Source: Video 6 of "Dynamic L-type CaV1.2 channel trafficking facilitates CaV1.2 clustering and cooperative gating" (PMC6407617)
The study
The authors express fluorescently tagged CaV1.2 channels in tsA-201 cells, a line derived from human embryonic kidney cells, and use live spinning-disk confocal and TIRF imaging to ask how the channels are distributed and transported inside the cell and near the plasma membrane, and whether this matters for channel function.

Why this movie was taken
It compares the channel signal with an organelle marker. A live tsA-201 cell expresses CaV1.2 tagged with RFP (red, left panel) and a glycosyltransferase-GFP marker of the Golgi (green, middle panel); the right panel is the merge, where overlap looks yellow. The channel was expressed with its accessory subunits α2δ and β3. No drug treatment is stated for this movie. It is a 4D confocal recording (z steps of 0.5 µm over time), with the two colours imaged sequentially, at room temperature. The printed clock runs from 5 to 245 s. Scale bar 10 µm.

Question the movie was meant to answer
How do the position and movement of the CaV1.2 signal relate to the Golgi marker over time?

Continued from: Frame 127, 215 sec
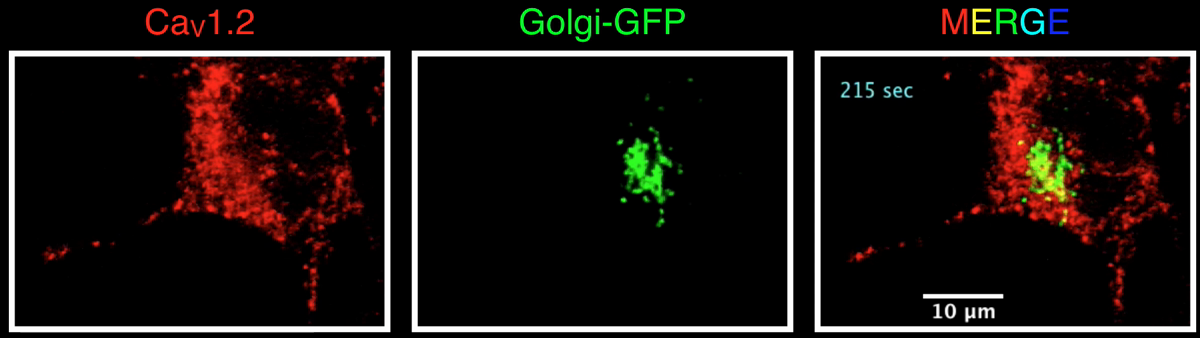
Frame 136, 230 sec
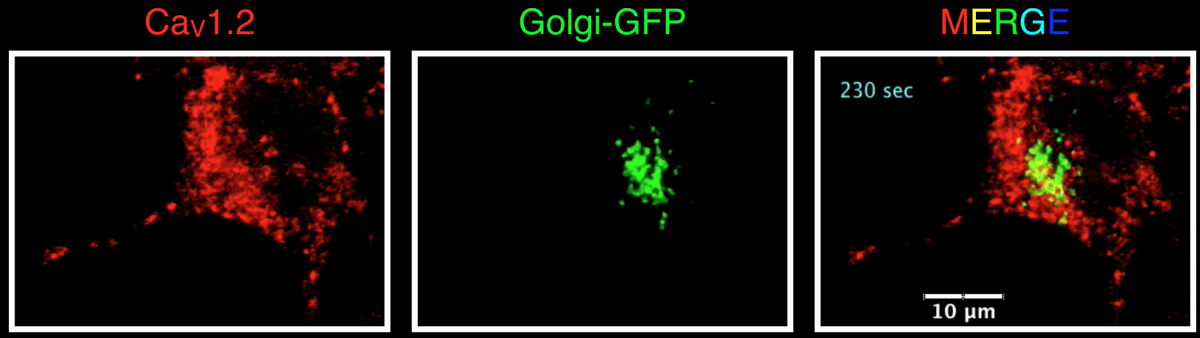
CaV1.2-bearing structures take apart the strand between the presumed nucleus and the pocket below it. The strand is patchy but still spans the gap at 220 s, is reduced mainly to an isolated clump by 225 s, and by 230 s only faint patches remain on its Golgi side, so the two channel-poor areas become almost continuous there. Stepwise loss fits vesicles dispersing or an ER tubule retracting, though a depth change is possible. The boundary was temporary, so the pocket's identity stays open.

The Golgi also remodels slightly. A thin beaded extension on its nuclear side stays linked to the main lobe until 225 s, but by 230 s a gap separates its upper puncta, which stay nearly in place. This may be tubule fission, without visible departure of a carrier.

Channel signal persists at the small Golgi element beside the upper lobe and in the lower lobes without spreading, and the element on the lower flank stays poor in channel. In the longer process the distal channels barely move, while those in the shorter process become sparser; no Golgi enzyme enters either.

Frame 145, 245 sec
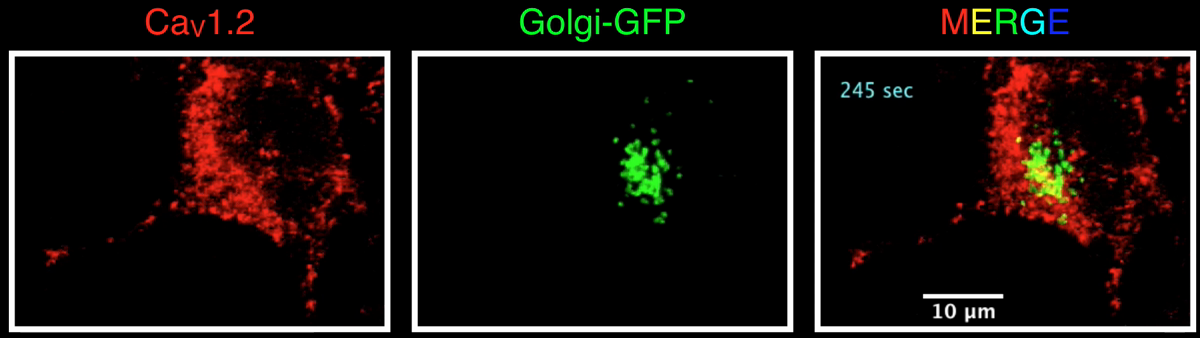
CaV1.2-bearing structures partly rebuild the bridge below the presumed nucleus while the Golgi holds its place. From the faint patches left at 230 s, a short strand extends from the side away from the Golgi by 235 s, and a thin, patchy bridge is present at 240 s. Partial return at one site within about 10 s suits vesicles lining up again or an ER tubule re-extending, though depth changes remain possible.

In the longer process, signal near the root fades at 235 s and is back by 240 s, while the distal group does not advance; channels in the shorter process form a fuller file. The Golgi enzyme enters neither.

Over the whole recording, most channel lies outside the Golgi and rearranges faster than it. Channel signal over the Golgi is about 20% higher than at the start. Most of that came as a step at 95–105 s, and the neighbouring pool later brightened by a similar amount, so there is no lasting selective build-up. Overlap persists at the small element beside the upper lobe and in the lower lobes, so some channel may be in transit there. With no ER or vesicle marker, the larger pool's compartment stays unresolved.

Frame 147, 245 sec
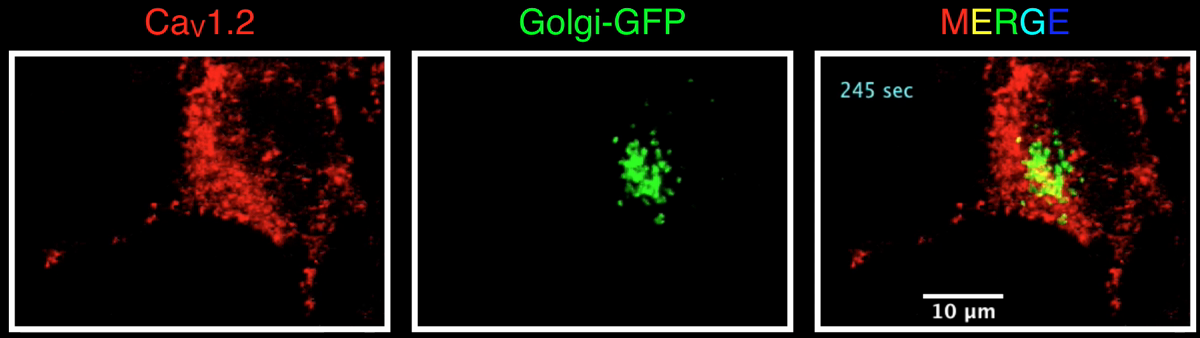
CaV1.2-bearing structures make one last local rearrangement, taking apart the bridge below the presumed nucleus while the Golgi stays put. The clock remains at 245 s, and the channel panel is only catching up with the merge, so no time is added.

The thin bridge of 240 s is reduced to a few isolated patches at 245 s. Its short life suits dispersing vesicles, a retracting ER tubule or a depth change. On the Golgi side of the nucleus, a row of channel puncta becomes a short oblique strand, while the curved band on the far rim stays in place.

In the longer process, the distal channel clump becomes more compact without advancing. Golgi enzyme stays out of both processes; one small lower Golgi element merely rounds up in place. The element beside the upper lobe still carries channel, and overlap in the lower Golgi lobes is at its clearest, but nothing leaves as a stream. The overall reading stands: most channel rearranges outside the Golgi, with a small, persistent share over it.

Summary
This tsA-201 cell holds a large intracellular pool of CaV1.2 around a compact, anchored Golgi. From other work, the channel is made in the ER, crosses the Golgi and reaches the plasma membrane, and in tsA-201 cells most surface delivery was attributed to recycling (PMC9082888). At 5 s, channel fills much of the cytoplasm and both processes, while Golgi enzymes stay in a lobed cluster beside the presumed nucleus. Within seconds, channel strands and puncta break and re-form. A pocket below the nucleus clears at 125–130 s, partly refills by 145–165 s and is clear again at 190–225 s; the strand on its nuclear side breaks at 220–230 s, partly returns by 240 s and breaks again. In the longer process, channels reach 1–2 µm farther by 15–20 s and spread along it at 40–55 s, then thin without sustained outward advance. The main Golgi shifts by no more than about 1 µm. Small pieces do move: one travels about 3 µm at 20–35 s, and another separates from the upper lobe at 120–125 s. Golgi enzymes are never detected in the processes.

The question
The movie answers this partly. On position it is fairly clear: close to nine-tenths of the CaV1.2 signal lies outside the Golgi-marked area throughout, although most of the Golgi area has some channel over it. Channel signal over the Golgi rises by about 20%, mostly at 95–105 s, but the neighbouring pool later brightens as much, so lasting selective accumulation is not shown. On movement, the two are largely independent: the fine pattern of channel changes faster than that of the Golgi, channel rearranges in the pocket and processes without Golgi enzyme, and the Golgi piece that travels carries no extra channel. No stream of channel leaves the Golgi. Sequential imaging, 5 s gaps and limited depth resolution leave true co-residence unproven. The non-Golgi compartment is unlabelled; in other cells of this study the channel does not trace an ER marker and takes up endocytosed dye, which favours recycling vesicles.

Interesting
First, channel signal in the longer process falls by more than half between 70 and 245 s, and haze over the nucleus falls by about two-thirds, while the perinuclear pool brightens by about a fifth. Total channel signal does not fall, so bleaching is unlikely. Channel may be gathering near the Golgi, or the imaged plane may have drifted; I am confident of the change, not its cause. Photoactivating channel in the process, with a membrane marker and full depth, would separate these; nocodazole would test microtubule dependence.

Second, channel marks the far nuclear rim throughout, as a band that turns punctate and continuous again within seconds. Vesicles held near the nuclear envelope or perinuclear ER would both fit, and I cannot choose. Faster imaging with ER, endosome and nuclear markers would.

Third, two small Golgi elements differ. The one released at 120–125 s is richer in channel than its surroundings at most time points from 135 to 245 s, whereas one on the lower flank loses about two-thirds of its channel signal at 205–210 s and keeps its enzyme. Channel may reside in the first and have left the second, or neighbouring vesicles may come and go; my confidence is moderate for the first and low for the second. Synchronised release of channel from the ER, imaged in both colours simultaneously at higher resolution, would distinguish these.

